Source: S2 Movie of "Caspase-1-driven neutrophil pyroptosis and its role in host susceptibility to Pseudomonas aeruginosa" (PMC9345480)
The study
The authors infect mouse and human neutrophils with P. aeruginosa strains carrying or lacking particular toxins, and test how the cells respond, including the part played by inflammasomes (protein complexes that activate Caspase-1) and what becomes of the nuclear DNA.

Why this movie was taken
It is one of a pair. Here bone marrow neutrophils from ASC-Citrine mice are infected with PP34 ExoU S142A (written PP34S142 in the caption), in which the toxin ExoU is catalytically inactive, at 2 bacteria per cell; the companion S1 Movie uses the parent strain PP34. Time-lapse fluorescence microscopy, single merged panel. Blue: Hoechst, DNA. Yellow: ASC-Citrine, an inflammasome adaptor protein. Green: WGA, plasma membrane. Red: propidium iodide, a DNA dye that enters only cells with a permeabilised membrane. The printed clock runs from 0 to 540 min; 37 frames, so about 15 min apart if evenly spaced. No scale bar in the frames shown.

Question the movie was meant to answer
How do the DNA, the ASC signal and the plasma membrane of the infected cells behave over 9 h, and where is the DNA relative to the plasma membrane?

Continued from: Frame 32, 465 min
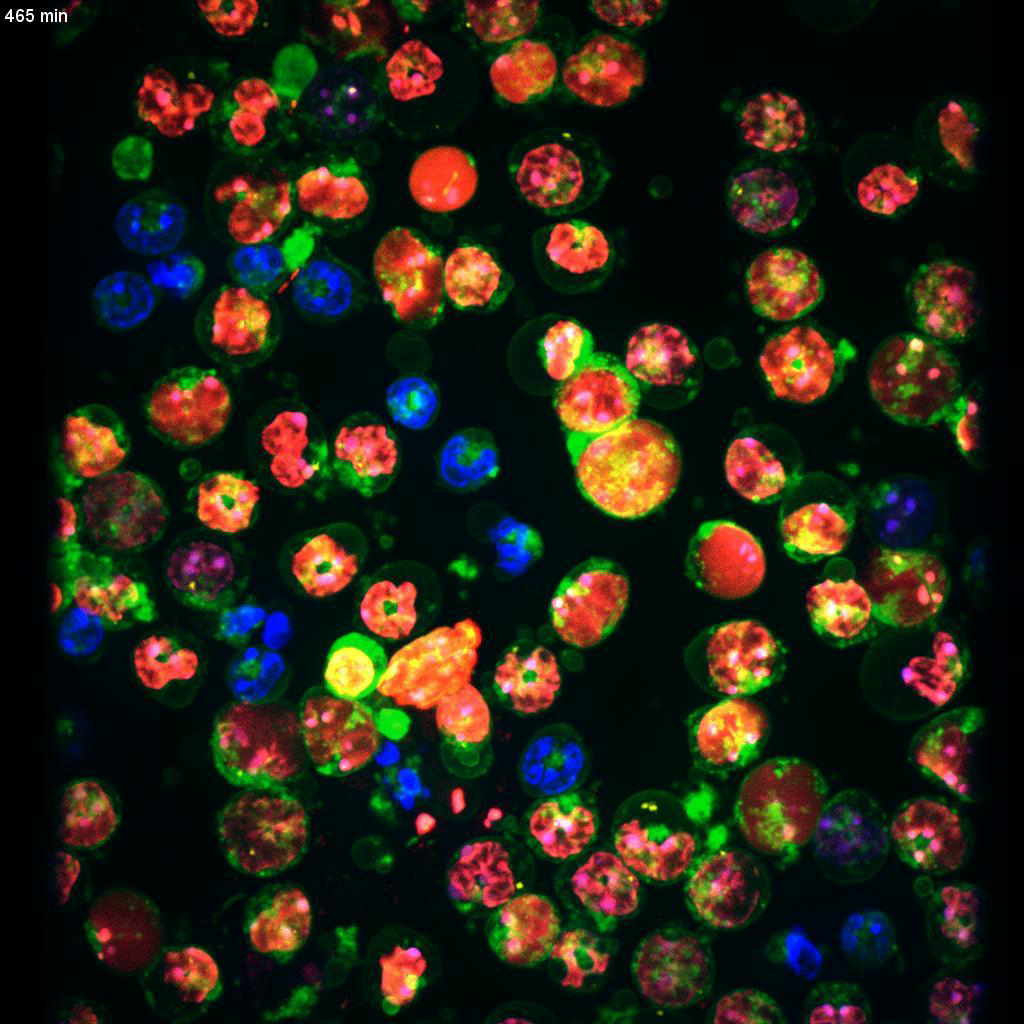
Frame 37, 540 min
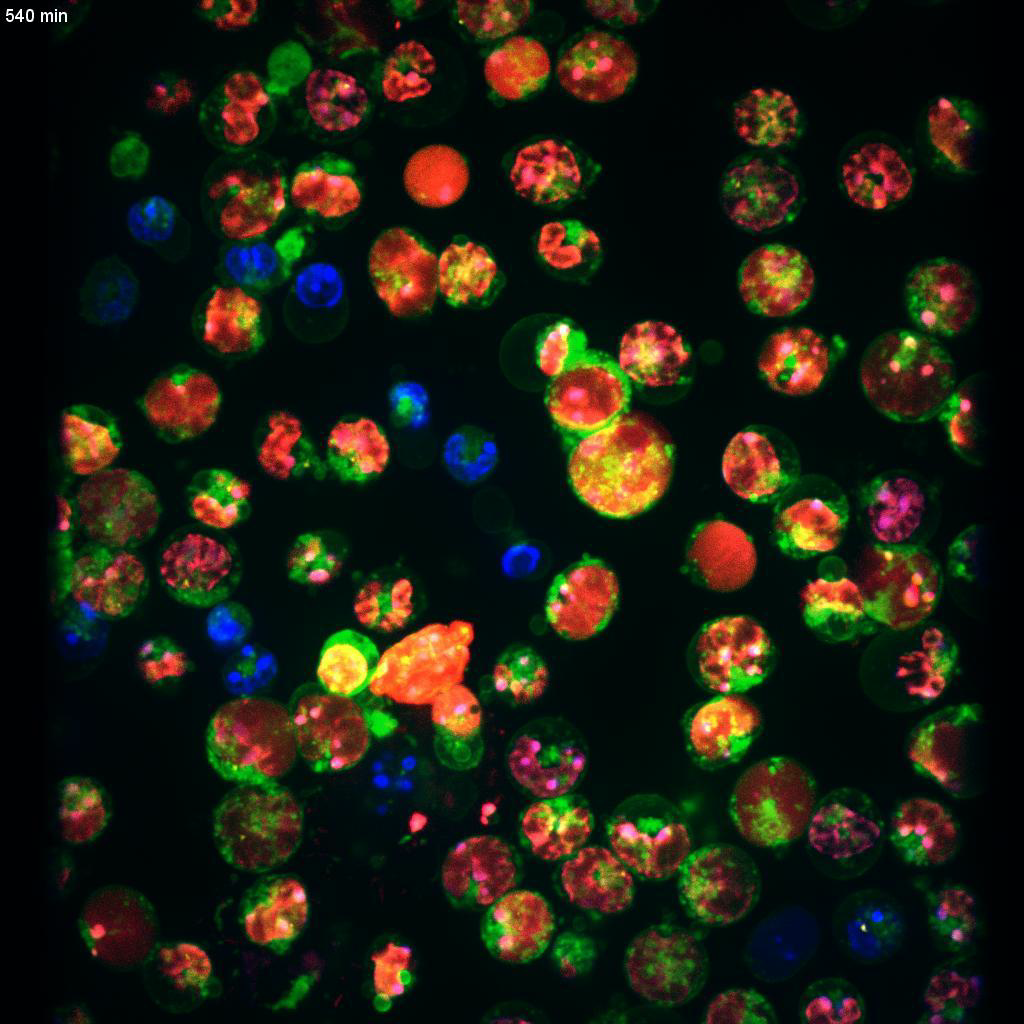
Even the late survivors are still entering the inflammasome death programme, so they had not all escaped effective infection as I suggested. The speck-bearing cell near the top left finally became clearly propidium-positive and has a sharply textured nucleus. Below the field's centre, a cell excluding dye at 465 min blurred by 480, stained weakly by 495 and now has bright foci in an expanded membrane. At lower right, one cell has a speck while excluding dye; its neighbour, which had been changing shape, carried a speck by 510 min and lost most of its Hoechst signal by 540, still without propidium. Another cell at upper left has ballooned before dye entry. Below the crescent corpse, an unstained nucleus has separated into several compact balls, perhaps apoptotic fragmentation or very deep lobes.

In older corpses, two coarse nuclei at lower centre have smoothed and hold their expanded area within WGA-marked bodies. A few ring nuclei left of centre look reduced to clumps, but their WGA outlines shrink with them and most corpses dim together in these 75 min, so a shift in focus probably explains much of this; DNA loss is not shown.

No strands cross the membranes. At 9 h, most visible DNA, compact or expanded, remains within the WGA-marked boundary, unlike classical NETs, although boundaries are unclear in a few corpses.

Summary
Neutrophils that sense cytosolic bacterial products can assemble an ASC speck, activate Caspase-1 and open gasdermin D pores. The movie fits this sequence but labels only ASC. At 0 min most cells excluded propidium, and about three carried specks. Specks then appeared asynchronously, with at least eight new ones between 120 and 195 min and about a dozen between 240 and 315 min. Strongly stained nuclei rose from about 7 of some 100 at the start to 34 at 240 min and 65 at 390, levelling off near 78 by 435–465. Where the order could be followed, the speck usually preceded propidium entry by 15 to 30 min, sometimes by an hour or more. A few deaths showed no clear speck.

Many cells rounded up, and from 105 min some lifted a thin, WGA-marked balloon, while the nucleus usually stayed compact during early leakage. Chromatin expanded later in a subset: DNA filled most of one rounded corpse by 195 min and of a ballooned cell by 390. Other corpses kept ring or lobed nuclei. About a dozen cells still excluded propidium at 540 min, at least one of them with a speck.

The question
The movie answers this partly. Containment is clearest: membranes become permeable and often balloon, yet most visible DNA stays inside the WGA-marked boundary, with no strands crossing it (240, 390 and 540 min). ASC changes from diffuse or undetectable to a speck, usually before propidium entry (105–120, 135–165 and 210–240 min), although specks are hard to distinguish in older corpses, where WGA and propidium overlap. DNA expands within some cells, best seen in the lower-right corpse between 30 and 240 min, where its area doubles, and in the dead trio between 240 and 465 min, where the bubble also retracts; it does not in all. Whether it has left the nucleus remains unproven without a nuclear-envelope marker. A few boundaries are unclear, and this field alone cannot establish Caspase-1 dependence. In the companion S1 Movie, with active ExoU, cells also become permeable progressively, but few balloon and more stained DNA lies without a clear WGA border, so the contained, ballooning form is more typical here.

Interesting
Some membranes balloon before propidium enters, as in a cell at 105 min and the one above the dead trio at 240 min. Small pores may admit ions and water before larger leakage. I am fairly sure of the order, less of the cause. Test with gasdermin D-deficient cells, osmotic protectants and dyes of graded size.

Hoechst often fades and nuclei blur after the speck, then many nuclei regain sharp texture as propidium enters. This could be transient nuclear swelling or dye exchange. The sequence is convincing, the mechanism uncertain. Test with fluorescent histone and lamin, without DNA dyes.

Permeabilised cells diverge: some chromatin spreads through the cell body, while other ring or lobed nuclei stay compact for hours. Pore number, histone processing or maturation stage could differ. I am fairly sure of this divergence. The apparent shrinkage of some rings after 465 min is not secure, because most corpses dim and narrow together then, as focal drift would cause. Test with three-dimensional imaging, histone-citrullination and lamin staining, PAD4 inhibition and maturation markers.

